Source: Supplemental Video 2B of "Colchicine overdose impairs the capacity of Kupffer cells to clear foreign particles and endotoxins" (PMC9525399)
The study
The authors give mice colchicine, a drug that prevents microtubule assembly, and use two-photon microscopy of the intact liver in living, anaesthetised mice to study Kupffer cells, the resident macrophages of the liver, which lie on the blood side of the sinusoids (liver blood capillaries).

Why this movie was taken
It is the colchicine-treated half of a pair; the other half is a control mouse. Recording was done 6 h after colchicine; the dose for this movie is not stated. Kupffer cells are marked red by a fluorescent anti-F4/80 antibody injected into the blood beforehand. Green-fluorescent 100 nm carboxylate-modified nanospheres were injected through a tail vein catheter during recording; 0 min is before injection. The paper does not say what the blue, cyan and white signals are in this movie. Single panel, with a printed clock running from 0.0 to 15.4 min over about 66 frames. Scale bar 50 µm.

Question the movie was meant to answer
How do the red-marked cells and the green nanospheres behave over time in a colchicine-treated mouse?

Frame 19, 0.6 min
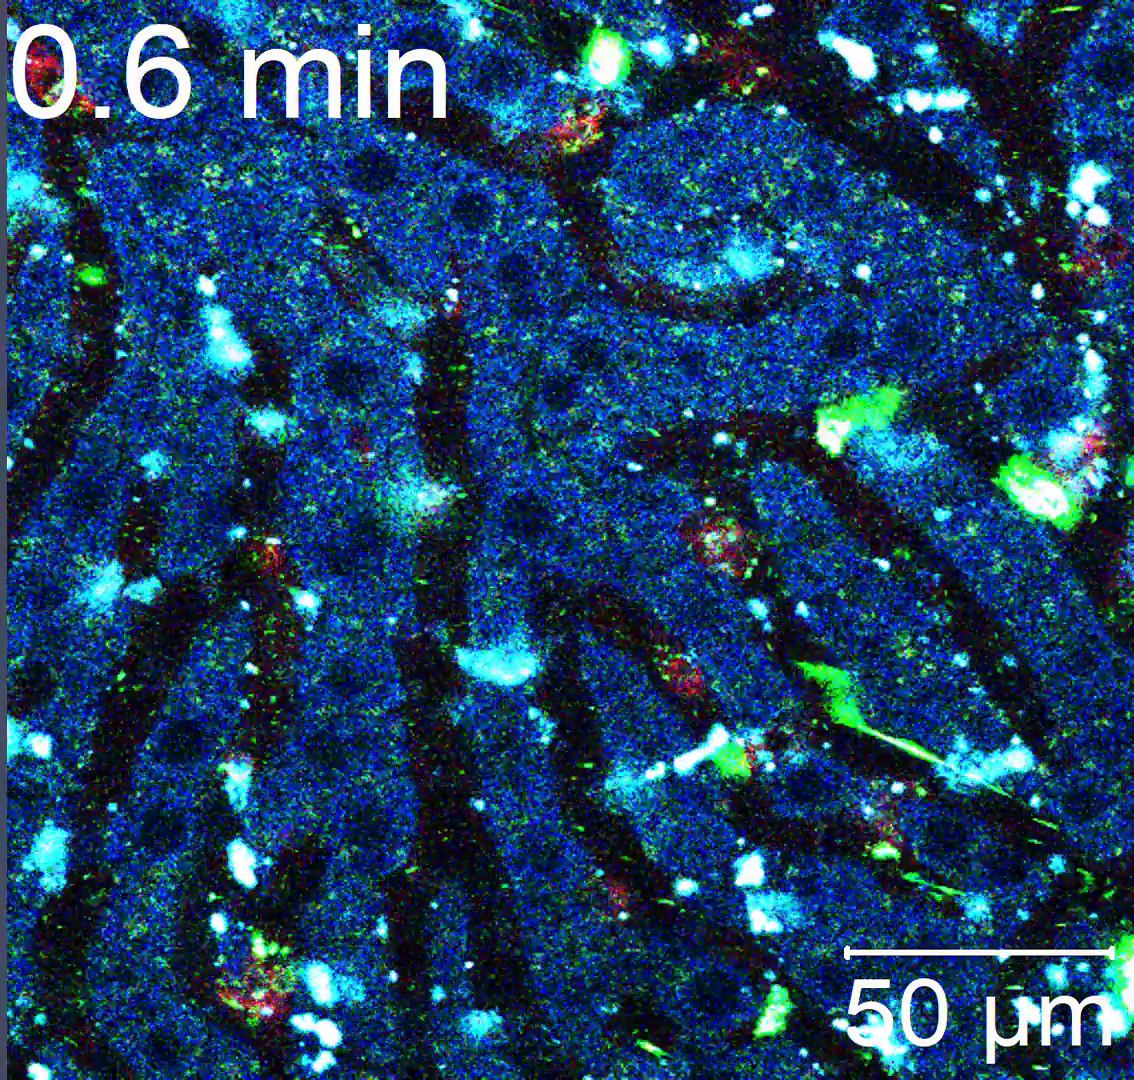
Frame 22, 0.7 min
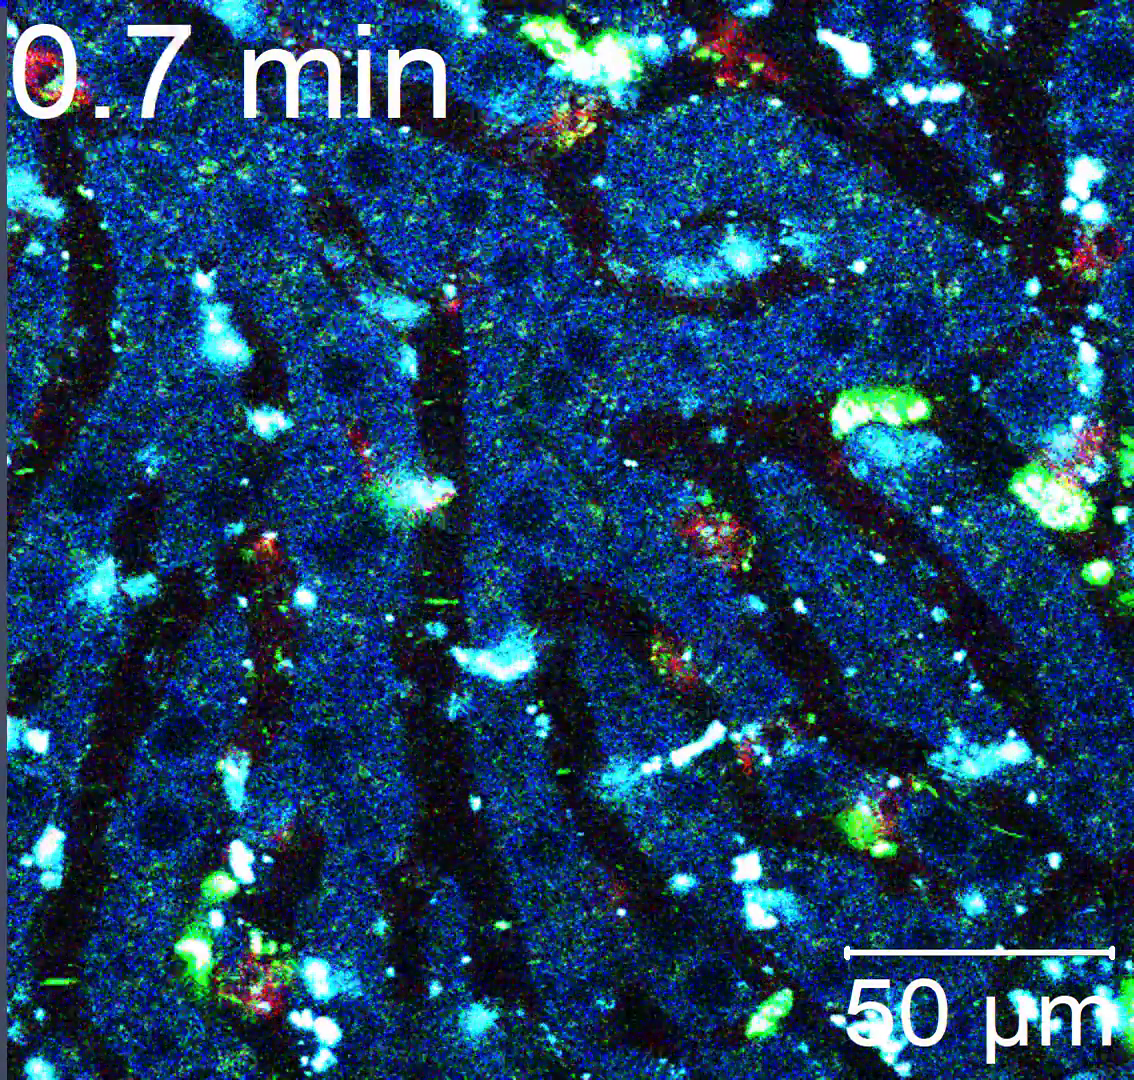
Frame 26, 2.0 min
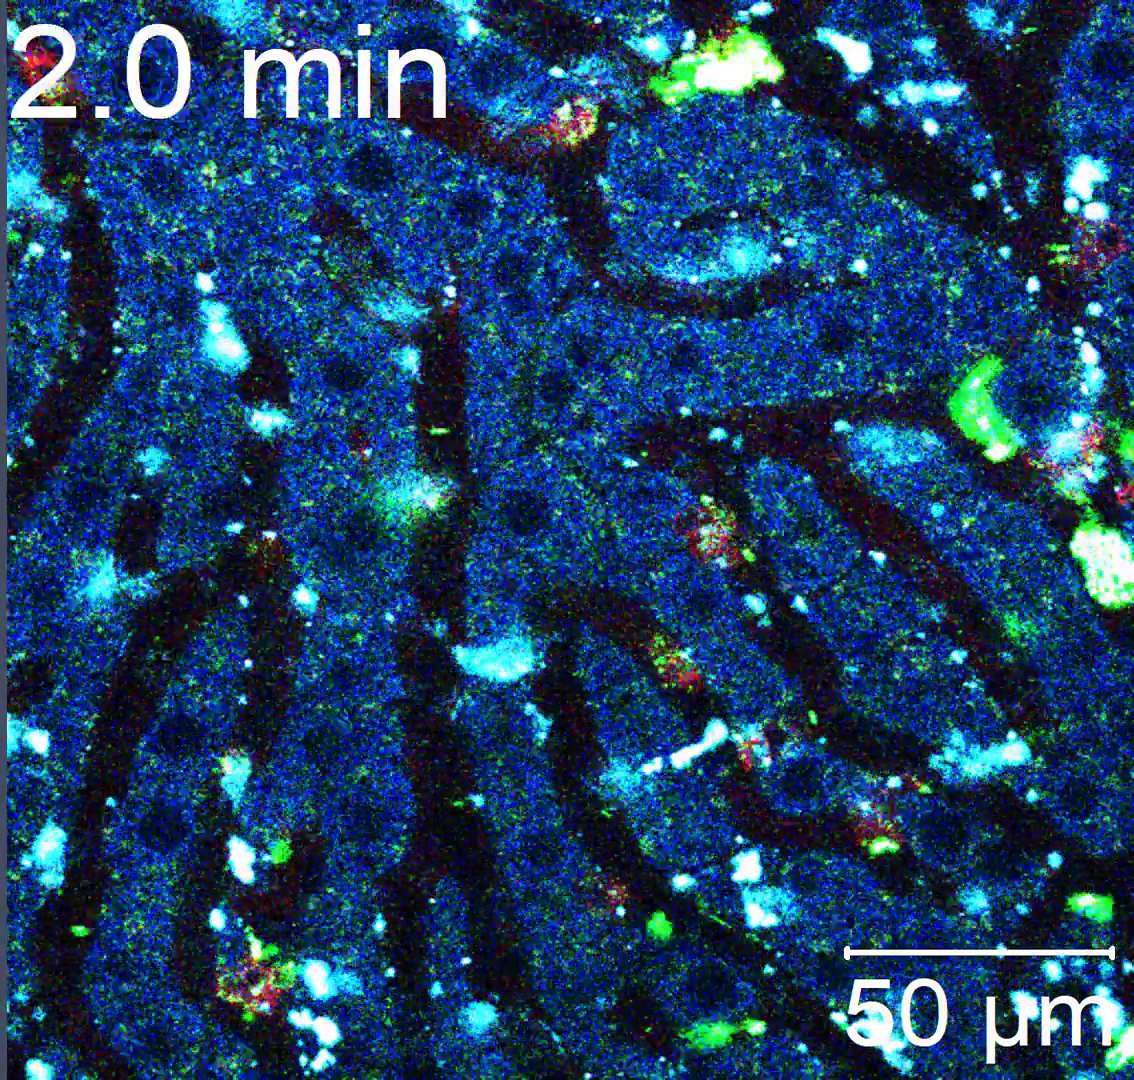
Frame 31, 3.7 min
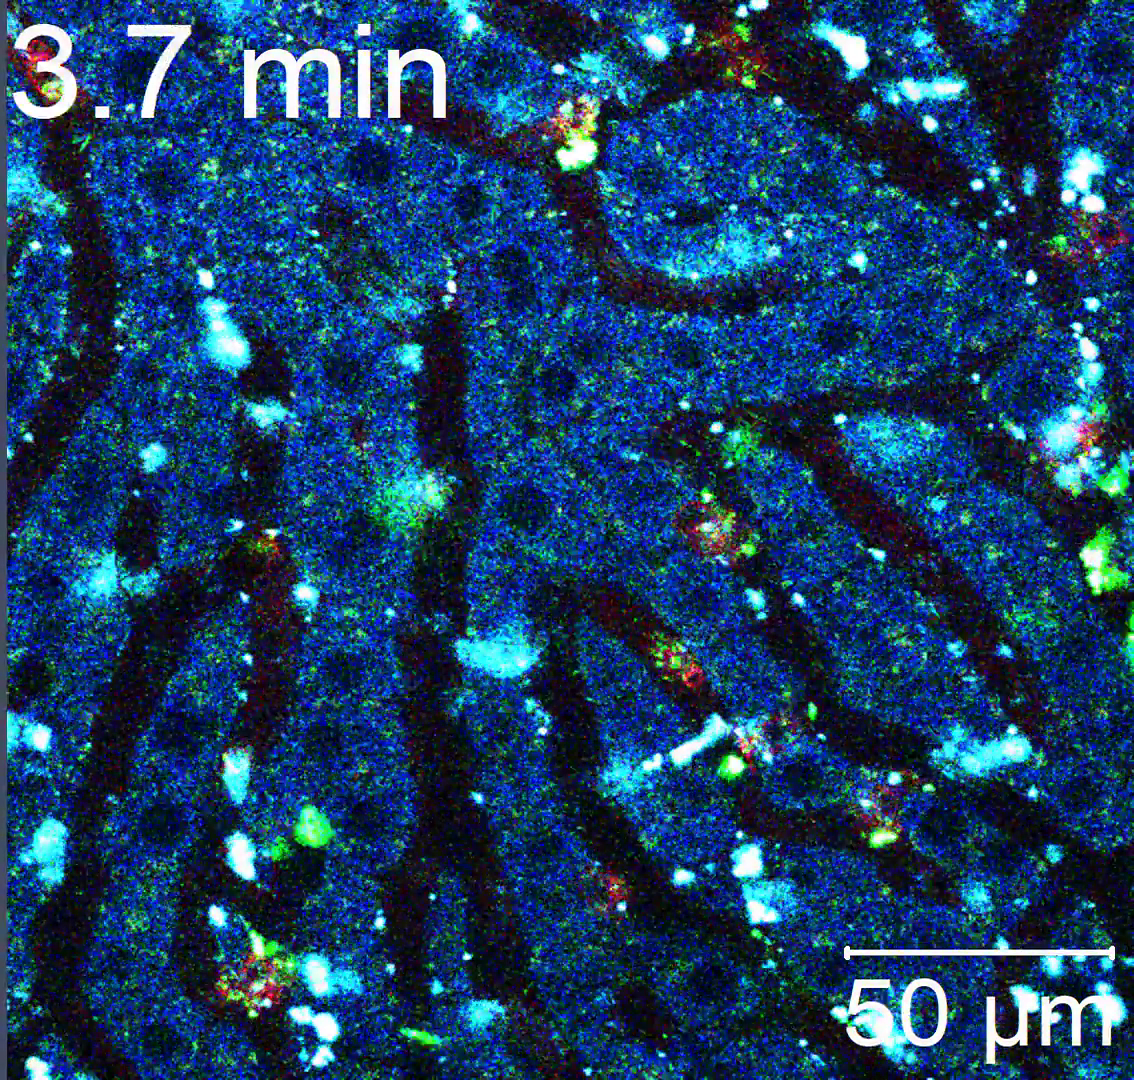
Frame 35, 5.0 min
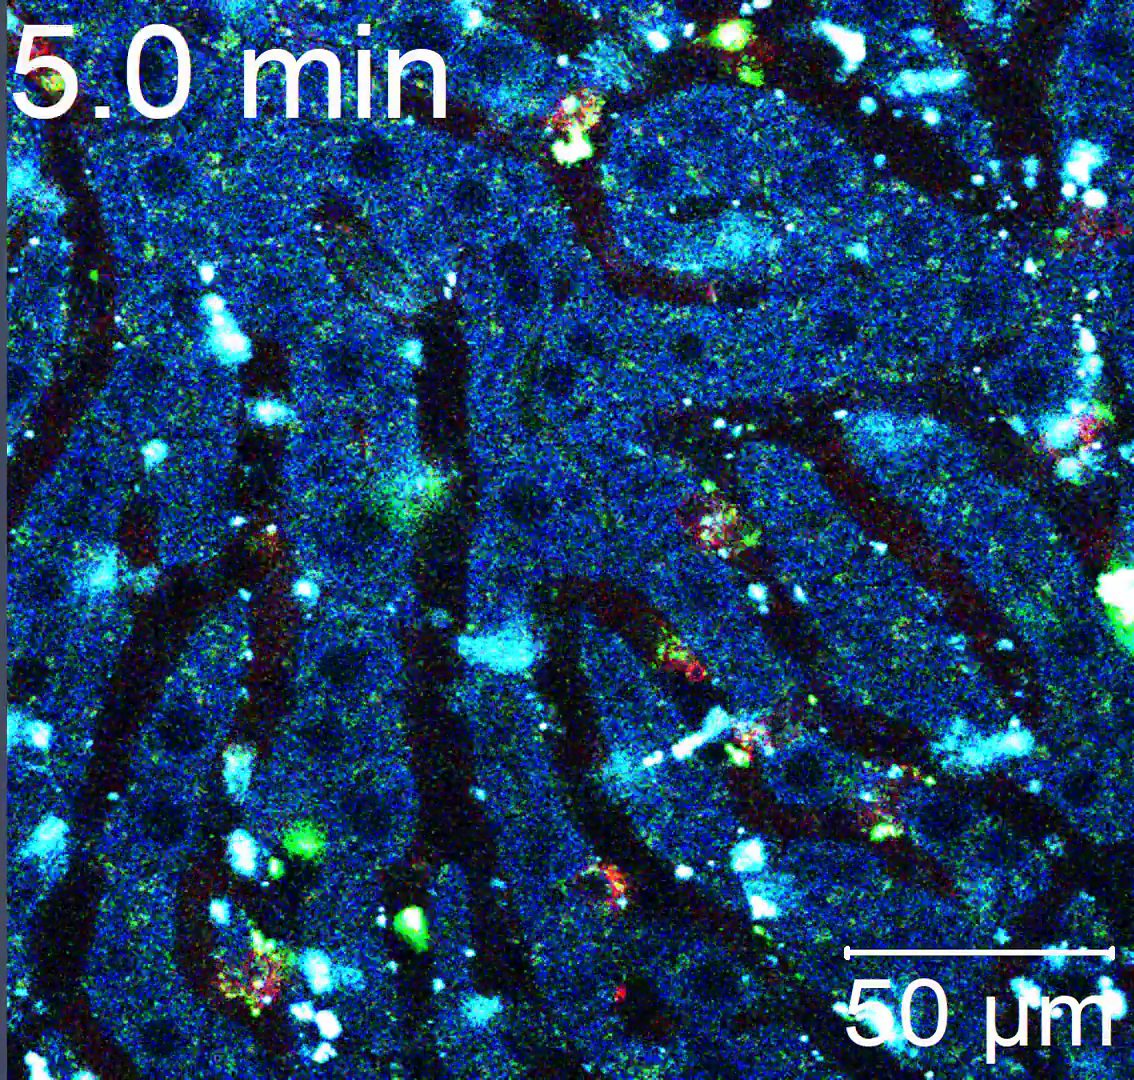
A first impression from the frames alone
Some sinusoid lumens carry a faint, lasting haze in the F4/80 channel while neighbouring lumens stay dark. Seen: from about 0.6 min the diagonal right-hand sinusoid, and later the left-edge sinusoids, show dim F4/80-channel signal along tens of micrometres. The central sinusoid stays nearly black in the same frames. By about 13.4 min the diagonal lumen looks darker again. The notes do not mention this. Known: the antibody was injected into blood, and well-mixed plasma antibody should tint all perfused sinusoids similarly. Inference: the haze could be thin F4/80-bearing Kupffer cell sheets above or below the section, antibody shed from or bound to the sinusoid wall, or a higher plasma share where few red cells flow. If it is thin Kupffer cell processes, the cells are less rounded than they look and the F4/80-marked area used for loading is underestimated.

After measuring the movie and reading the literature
Red haze in liver capillaries is probably plasma
A faint red haze that switches on and off in some liver capillaries of this movie is most likely injected antibody still in the blood plasma, seen when few red blood cells fill that capillary, rather than hidden sheets of Kupffer cell, though red blood cells were not labelled to prove it.

Sinusoids carry plasma and red cells. Antibody still in plasma should tint a lumen according to its plasma share, and unlabelled red cells should darken it. The question is whether the red haze is that, or Kupffer cell membrane. Nothing here labels red cells, so the cause remains inferred.

The haze is real. Of 14 segments, 5 rise above their own baseline in at least 13 of 54 later frames; 7, including both central segments, almost never do. The diagonal rises from 17.8 to 30.6 and falls to 16.1. 'Lasting' needs correction: the same segment reads 23.7, 13.2 and 25.5 in three consecutive frames. Fixed antibody or Kupffer sheets should not come and go like this.

Nanosphere bleed-through fails: green is equal in hazy and dark diagonal frames. Motion is not fully excluded. Steps are mostly independent between lumens (mean r 0.036), but 4 of 6 active lumens rise together at frames 28-29 while the flat ones do not. A shared flow pulse or a brief focus shift would both fit.

The best support for plasma comes from another mouse. In movie 4B blood-borne LPS and red vary together within 11 of 11 lumens (mean r 0.82), not across lumens, with a slope above what CLF arrival allows for bleed-through. Tissue tiles also correlate, at 0.38 against 0.71 in lumens, so part is shared motion or gain. In the present movie nanospheres do not repeat that test: lumen tiles correlate less than tissue (0.17 against 0.38).

Particles give weak support. One hazy lumen had denser, rounder spots than the central sinusoid, but the diagonal was not denser, and another measure found nothing. A dark core between red rails, as a plasma rim would give, was clear in one of eight plotted segments and visible in control mean images.

Lumen tiles brighten more often than tissue in 4 of 4 measured movies, two of them controls. The colchicine movie is higher in the nanosphere pair and lower in the LPS pair, so no drug effect is claimed.

The source paper's Fig. 5A shows the tint at 6 min without comment, and its Methods, Results and Discussion do not mention it. The nearest paper opened uses deliberate plasma dye to follow brain capillary stalls. What is left as new is small: the injected F4/80 antibody probably doubles as a plasma marker. The plasma part of the first reader's list is supported; the idea that Kupffer cells are less rounded than they look is not. A plasma dye with labelled red cells and an isotype antibody would decide it.

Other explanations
Thin F4/80+ Kupffer sheets above or below the plane (about 7%): could give dim signal along a vessel, but would not vanish and return between frames in cells reported as static. Not tested by depth stack.
Focus or tissue motion (about 12%): drift reaches about 19 px and 4 of 6 active lumens step together at 28-29. Against: other steps are mostly unsynchronised (mean r 0.036) and the flat lumens do not follow; blue is similar in hazy and dark diagonal frames (38.8, 40.4).
Wall-bound or shed antibody (about 5%): may explain rails, not centre filling that reverses.
Green bleed-through or scatter (about 2%): diagonal green 20.9 hazy, 21.4 dark, r 0.06. One event, topR frame 29, is a passing aggregate.
Red-labelled flowing cells or platelets (about 4%): no cell-sized texture seen; not excluded at this resolution.

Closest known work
Nearest opened: PMC10495839 (opened in passages), two-photon imaging of mouse brain capillaries with plasma dextran to follow flow stalls. Same: reading a capillary's flow state over time from a plasma label. Differs: brain, deliberate dye, stalls rather than tint.
PMC9525399 (opened): source of the movies; does not mention the tint.
PMC3790673 and PMC4552763 (search openings only): cell-free plasma layer, and separation of plasma from red cells at branches; general support for the mechanism.
PMC2750163 and PMC1550823 (search openings only): intravital hepatic microcirculation in rats; no antibody haze in the openings.
Left as new: only that an injected F4/80 antibody appears to act as an unintended plasma label in sinusoids. Older work on intermittent sinusoidal flow is recalled, not opened.

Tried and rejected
Particle elongation in strip coordinates did not separate lumens; image-coordinate width did for one lumen, so that evidence is method-dependent. Colchicine effect failed in the LPS pair. Bleed-through tested in 2B and 4B. My first claim that neighbouring lumens never step together was wrong: 4 of 6 do at frames 28-29. The first cross-lumen test crashed and was rerun.

